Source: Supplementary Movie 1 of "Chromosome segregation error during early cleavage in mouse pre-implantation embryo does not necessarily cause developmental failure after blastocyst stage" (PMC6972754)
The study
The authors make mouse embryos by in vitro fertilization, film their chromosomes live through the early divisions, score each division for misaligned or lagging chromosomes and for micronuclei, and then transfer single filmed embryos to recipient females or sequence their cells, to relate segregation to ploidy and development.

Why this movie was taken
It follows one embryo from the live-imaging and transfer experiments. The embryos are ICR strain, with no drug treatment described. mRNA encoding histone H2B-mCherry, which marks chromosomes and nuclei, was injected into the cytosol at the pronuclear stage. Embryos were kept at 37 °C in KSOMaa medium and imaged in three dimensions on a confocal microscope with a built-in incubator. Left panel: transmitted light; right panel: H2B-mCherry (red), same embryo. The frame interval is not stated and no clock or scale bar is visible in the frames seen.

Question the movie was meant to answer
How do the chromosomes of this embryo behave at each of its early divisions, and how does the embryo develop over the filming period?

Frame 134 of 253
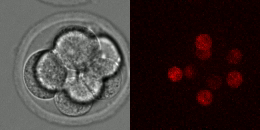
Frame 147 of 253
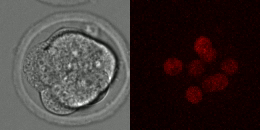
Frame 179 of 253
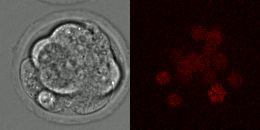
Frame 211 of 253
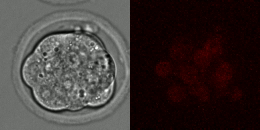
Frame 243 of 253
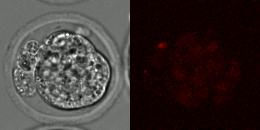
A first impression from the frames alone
The lineage of the excluded cell may be the reverse of that in the notes and may lead back to the spurred blastomere. Seen: at frame 173, before the frame 176 division, a small nucleus already lies in a protruding cell at the place where the later excluded cell sits at frames 179, 188, 195, 202 and 211. It lies beside the position of the bar-like chromosome mass of frame 166. That mass occupies the place of the youngest eight-cell-stage nucleus, which came from the last-dividing four-cell blastomere and so from the spurred cell. Inference: the excluded cell may have been born near frame 167 in the spurred lineage, not at frame 176 in the other. If so, the first-division defect and the later exclusion would share a lineage. The notes' lineage remains possible because cells rearrange at frames 174-181.

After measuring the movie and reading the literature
Discarded cell probably comes from the unmarked half
Followed frame by frame in one mouse embryo, the protruding cell that is probably the one later thrown out descends from the two-cell-stage cell without the visible chromosome defect; the small nucleus that suggested otherwise moves inward just as a newborn cell takes its place.

First, the limits. This is one embryo and one excluded cell, seen in projection. Tracking in depth, a membrane label and the cell's ploidy are not available, and one of my own tests partly went against me.

The embryo carried a micronucleus beside one of its two nuclei after the first division and gave a live pup. At about frames 215-217 a small protruding cell on the left breaks up. The reader proposed that it came from the marked blastomere, because a small nucleus already lies at that place at frame 173.

The stills are described correctly: that nucleus is 6 pixels from where the later cell's nucleus lies at frame 179, and it does come from the bar-like figure on the marked side (18 of 18 detector settings).

Yet it does not stay. Between frames 173 and 178 it moves from (39,78) to (57,69), into the main mass (18 of 18 settings). In frame 176 it is still visible when a compact newborn chromosome mass appears further out. In frame 177 the left site holds a nucleus twice as bright and under half the area, which then expands as another newborn nucleus did. One cell left and a newborn took its place: the reader's own refutation condition.

Tracked back from frame 211, the protruding cell's nucleus reaches that newborn in 18 of 18 settings. Its mother, the large lower nucleus, reaches the frame-127 division in 18 of 18, and the lower-right 4-cell nucleus reaches its birth at frame 90 in 18 of 18. That cell came from the right 2-cell blastomere; the spur is on the left one.

The weak link is the end. Starting at frame 214, only 12 of 18 settings give this answer; 6 return to the frame-173 nucleus. Those six leave through a weak detection and a mitotic figure. The nucleus also shifts 11 pixels at frames 213-214. In favour, the protruding lobe's rim is steady until frame 214 and collapses at frame 215. I put the unmarked lineage at about 95% for the protruding cell and 88% for the fragments.

This does not show the cell was normal: in the paper six of seven such embryos were abnormal in both blastomeres. Why it died is untested. The paper does not report the exclusion. The nearest known work, a review of blastomere exclusion, covers the general event. The other three movies end too early to test it. The proposed reversal came from widely spaced stills and should be dropped.

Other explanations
A. Reader's lineage: the frame-173 nucleus stays outside and is excluded. For: almost the same place in frames 173 and 179; 6 of 18 tracks started at frame 214. Against: 18 of 18 tracks inward, two objects in frame 176, jump in brightness and area; the 6 tracks pass through a weak detection and a mitotic figure. About 3%.
B. The fragments come from another cell, hidden in depth at frames 213-216. For: 11 px nuclear shift, faint nucleus, 6 of 18 failed tracks. Against: the protruding lobe itself collapses at frame 215. About 7%; that cell could be of either lineage.
C. Swap between the two frame-176 sisters at frame 178, when they overlap. Possible; lineage unchanged.
D. Swap at frames 124-125 between the lower-right 4-cell nucleus and a newborn overlapping it. Both descend from the right blastomere, so lineage at the 2-cell stage is unchanged.
E. Drift, splices or scaling: not supported.
F. Any other lineage error: about 2%.

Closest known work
Nearest: PMC10875028 (review, opened, passages only). Same: embryos exclude non-dividing, often aneuploid blastomeres and expel fragments; hyperploid mouse blastomeres show DNA fragmentation from the 16-cell stage. Differs: mainly primate, and no link found there to the sister of a micronucleated blastomere.
PMC6972754 (source, opened): same embryo; reports micronucleus and birth, not exclusion.
PMC4820631 (opened, passages): drug-induced mosaic mouse embryos, apoptosis mainly in the inner cell mass; here an untreated embryo loses one peripheral cell of unknown ploidy.
PMC7539487 (opened, passages): human blastocysts expel debris, often of different ploidy; no lineage.
PMC8494802 (opened, passages): mouse sequencing to the 8-cell stage; no exclusion found.
PMC10310642 (abstract only): ploidy of expelled human debris.
Left as new: only the lineage of one excluded cell in one embryo, which is a correction of the reader's proposal, not a biological finding.

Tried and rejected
Integrated H2B intensity as a lineage tag: varies with depth and overlap (sisters at frame 176 read 6250 and 9724). Coarse blob detection lost one frame-176 daughter at frame 178; a finer detector and by-eye check replaced it. Tracking from frame 214 is detector-dependent (12 of 18), so the claim was narrowed to frames 176-211, with the last step inferred. Following the frame-173 nucleus to the end failed after about frame 185. The 18 settings share one movie and one nearest-neighbour rule, so they test robustness, not independent repeats. Segregation errors at the frame-127 and frame-176 divisions were not scored.

